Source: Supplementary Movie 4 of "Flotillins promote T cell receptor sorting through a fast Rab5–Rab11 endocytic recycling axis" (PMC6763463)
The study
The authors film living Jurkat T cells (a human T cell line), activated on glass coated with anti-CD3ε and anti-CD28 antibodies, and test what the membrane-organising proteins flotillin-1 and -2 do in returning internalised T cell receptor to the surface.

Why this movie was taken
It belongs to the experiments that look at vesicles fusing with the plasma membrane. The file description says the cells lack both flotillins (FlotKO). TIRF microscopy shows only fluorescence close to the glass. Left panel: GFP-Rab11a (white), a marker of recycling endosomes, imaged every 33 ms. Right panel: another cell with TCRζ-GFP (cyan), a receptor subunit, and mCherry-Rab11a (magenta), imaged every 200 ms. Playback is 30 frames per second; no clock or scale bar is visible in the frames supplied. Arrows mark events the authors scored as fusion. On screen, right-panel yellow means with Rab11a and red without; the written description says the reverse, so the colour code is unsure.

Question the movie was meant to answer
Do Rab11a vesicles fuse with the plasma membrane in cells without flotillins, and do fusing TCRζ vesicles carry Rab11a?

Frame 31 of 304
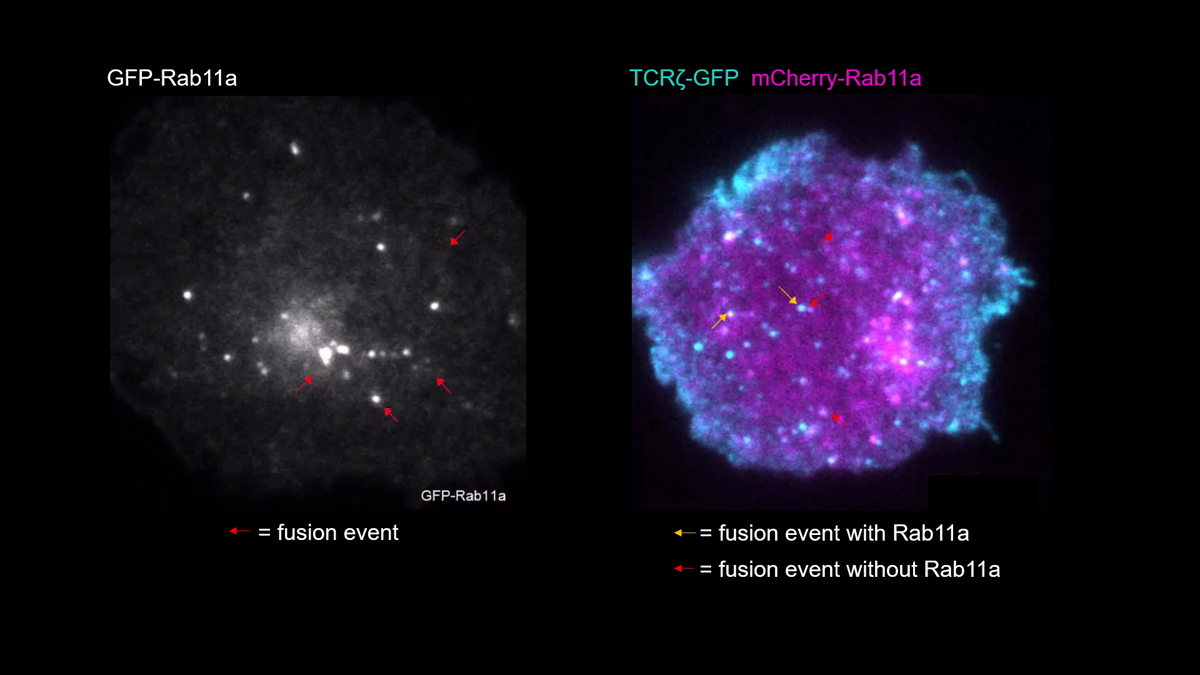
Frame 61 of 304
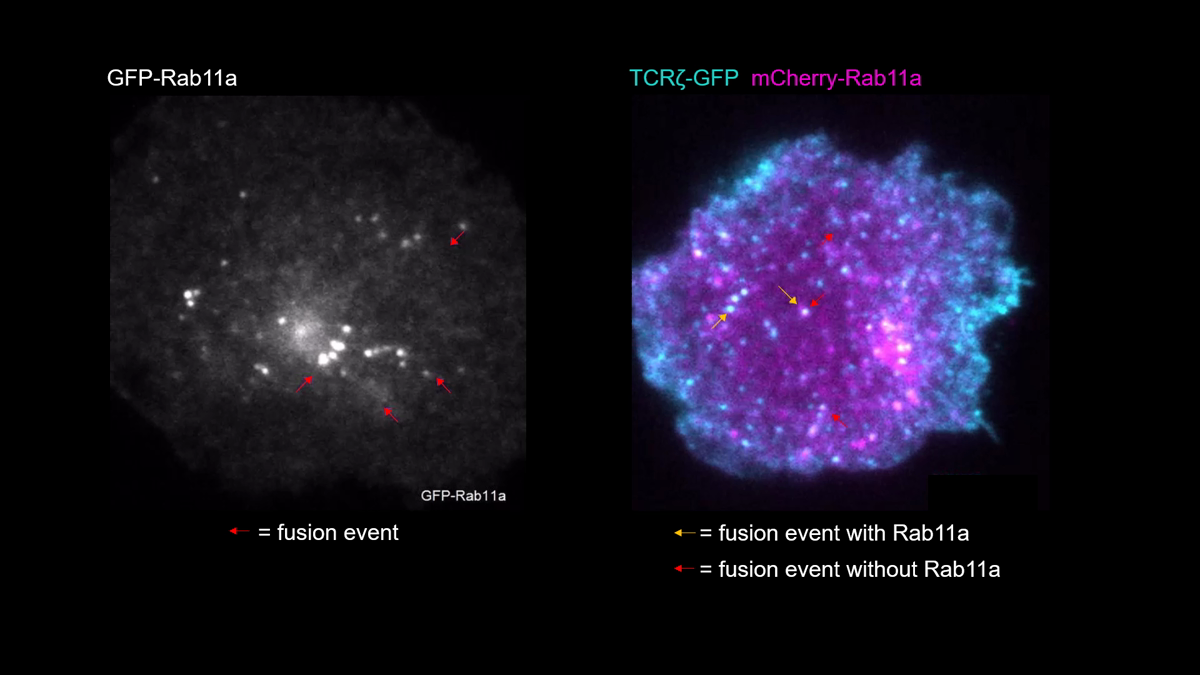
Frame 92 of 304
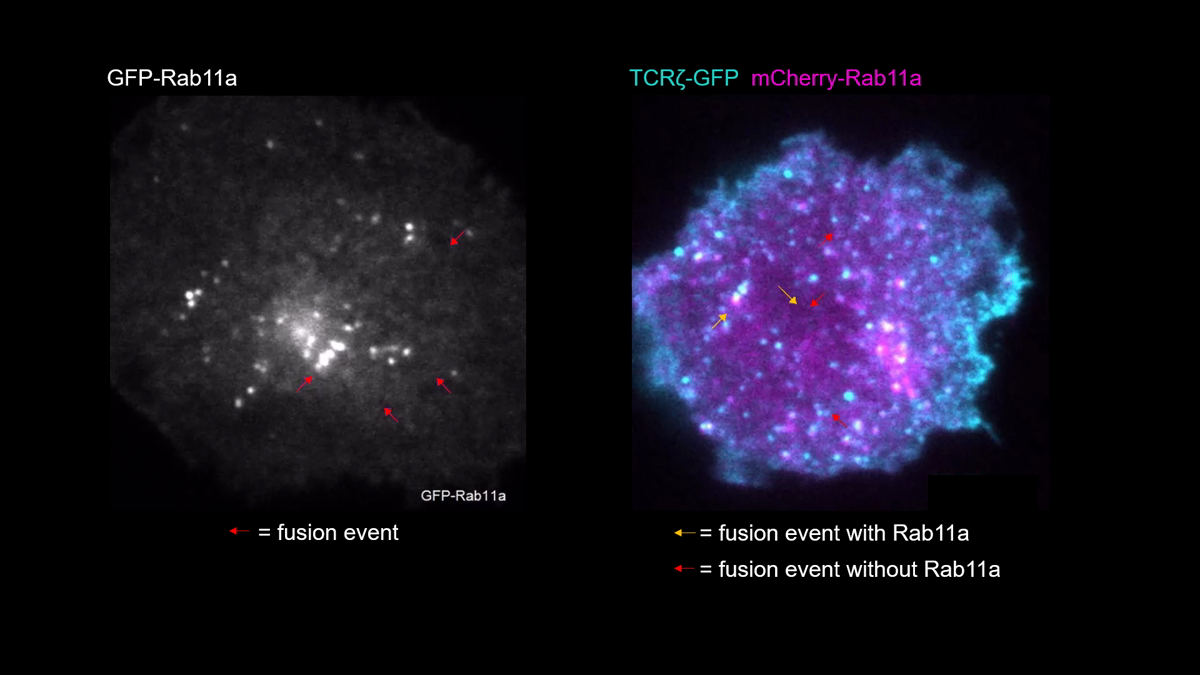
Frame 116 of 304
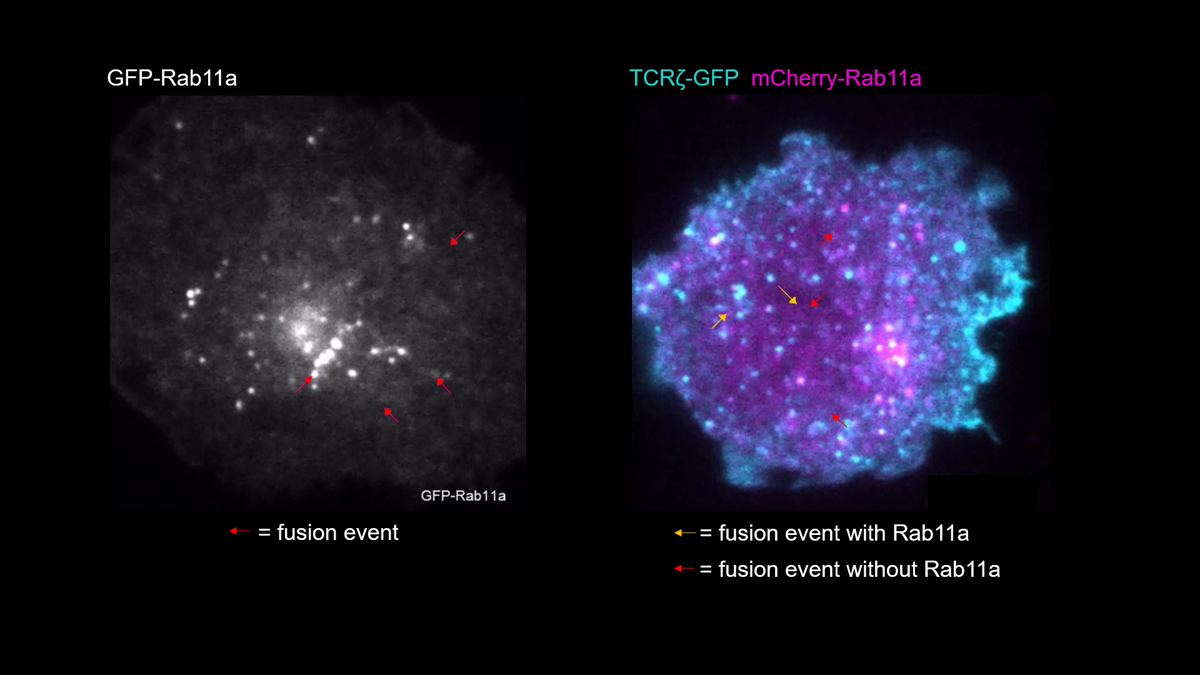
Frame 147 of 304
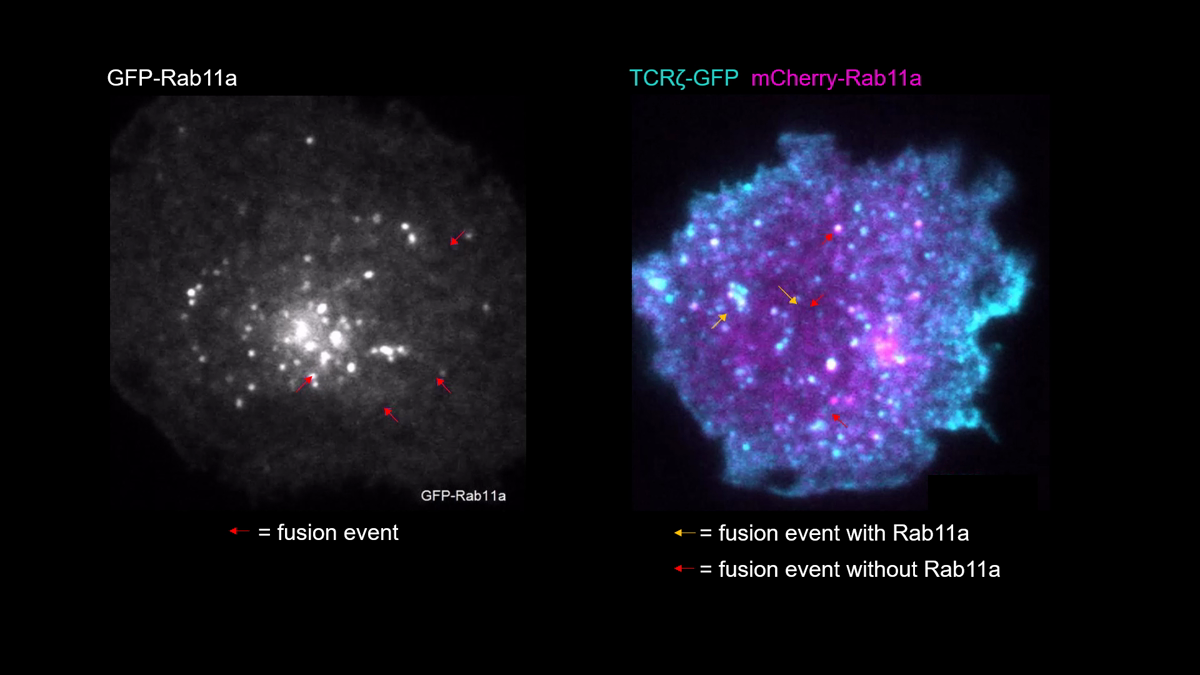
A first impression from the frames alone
Newly delivered TCRζ disperses instead of being captured by the anti-CD3ε surface. Frames: after fusion, the TCRζ haze at the central site (37-43 and 66-71) and upper site (155-160) spreads and thins within about a second, and no lasting TCRζ cluster is left at either place. Knowledge: a complete receptor carries CD3ε, so immobilised anti-CD3ε should be able to trap it. Inference: delivered receptor may meet few free antibody sites, be held off the glass, still carry bound antibody, or include ζ not assembled with CD3ε. Fast diffusion before capture elsewhere is also possible. This bears on whether recycled receptor can signal where it is delivered.

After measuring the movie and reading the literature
Delivered T cell receptor spreads without leaving clusters
In all five marked vesicle fusions in one flotillin-less T cell, receptor chains spread from the fusion site within about a second, in four of the five with nothing measurable left behind, but whether the antibody-coated glass later captures them was not tested.

The claim that antibody-coated glass fails to capture delivered receptor cannot be tested here: there is no uncoated control, no CD3ε or antibody label, no single-molecule tracking, and I did not count new clusters forming around the haze. What can be tested is what stays at the fusion site.

The observation holds for five of five arrowed events in one flotillin-null cell. Each docked TCRζ spot becomes a haze that thins within about a second. Total signal rises briefly in all five, and the spot widens in the four that could be fitted, which marks fusion and not departure. At one to two seconds four of five centres stand out by -8% to 6% of docked brightness; the fifth, in a crowded spot, by 17%, within the scatter of random positions. A retained 30% would have been seen at all five sites, 20% at four. A spot reappearing beside the first site at frame 43 carries much more Rab11a and is best read as a new vesicle.

Such dispersal is what diffusion predicts. At the published mobility of untethered TCR, about 0.08 µm²/s, about 15% of peak contrast should remain after one second; with tether-like mobility, more than half (inference, uncertain scale). In four of five events most TCRζ thus behaves as unbound for its first second or two. Receptors caught singly a micrometre away would be invisible against the refilling background.

Several measurements limit this. Fitted apparent D mostly exceeds the published value, from few points. In the two wild-type cells of Supplementary Movie 3 loss is usually slower: four of eight measurable events keep over 20% at one to two seconds, three of eight keep 15-44% at three to four, and in seven of ten the width hardly grows, suggesting slow release or confinement. In the flotillin-null cell itself only nine of the 28 strongest unmarked candidates fall to 20% or less, though that detector makes many false hits. Events were chosen by eye and co-fusions by a fall in peak intensity, which could favour dispersing ones. 'No residue' should not be extended beyond these events, and three cells cannot support a flotillin effect.

Fig. 3a, c, g of the source paper already displays the dispersal, unmeasured and without discussing capture. Transient and persistent receptor delivery is known in neurons, diffusion after fusion has been modelled for other receptors, and mobile TCRζ on this kind of glass was inferred before. What is new is a small residual measurement; whether recycled receptor is captured remains open.

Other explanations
1. Too few free antibody sites, receptor held off the glass, or antibody still bound. No evidence for or against: no antibody label, no membrane-glass distance, no uncoated control. About 0.1 as main cause.
2. TCRζ-GFP not assembled with CD3ε, from overexpression. For: only the transfected tagged ζ is seen, and surface signal appears mobile. Against: nothing direct, CD3ε was not imaged. About 0.1; can coexist with the best explanation.
3. Slow release through a pore, or transient confinement. For: fixed-width decay in 7 of 10 wild-type events. Against here: widening in the 4 KO events that could be fitted. About 0.1 for this cell, more likely in wild-type.
4. Scoring bias. Fusions were picked by eye and co-fusions needed a >15% fall in maximum intensity, so persistent deliveries could be missed. For: 19 of the 28 strongest unmarked candidates keep more than 0.2 at 1-2 s. Against: that detector also catches moving and crowded spots. It limits generality; it does not explain the five events.
5. Undocking or focus change. Against: signal rise and haze, neighbouring spots persist. About 0.03.
6. Bleaching of the haze. Against: neighbouring spots last many seconds and cell-wide signal rises 31 to 52. About 0.02.

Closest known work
NEAREST: PMC6763463 (source, opened). Same: Fig. 3 shows this dispersal. Left as new: only a residual measurement and detection limit for 5 events in 1 cell, and the question of capture, which is unanswered.
PMC4217495 (opened): receptor exocytosis in neurons is transient (about 2 s decay) or persistent. Same: receptor diffusing from the site, plus slower events. Differs: other receptors and cells, no ligand surface.
PMC5525284 (opened): models diffusion and release rate of TfR and Langerin after fusion in TIRF. Same: physical process. Differs: cargo, no ligand.
PMC8488633 (opened): free and tethered TCR diffusion on bilayers. Differs: resident surface TCR, not vesicle-delivered receptor on antibody-coated glass.
PMC5913236 (opened): same group; TCRζ on anti-CD3ε/CD28 glass at least partly refills a photoactivated region within 8 s, so mobile TCRζ on such a surface was already inferred. Differs: no fusion-site analysis.
Searches in checks gave no paper on capture of vesicle-delivered TCR at its fusion site.

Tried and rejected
Gaussian fits became unstable as the haze faded, so widths and D are only indicative. Power-spectrum estimate of pixel scale gave no clear cut-off. Blind detection of unmarked fusions gave too many false hits. The frame-43 spot as retained receptor was rejected by its Rab11a content. First crops missed the central site or sat beside the upper one, replaced by checks. Not run: a count of new stable clusters around each site against matched control sites.

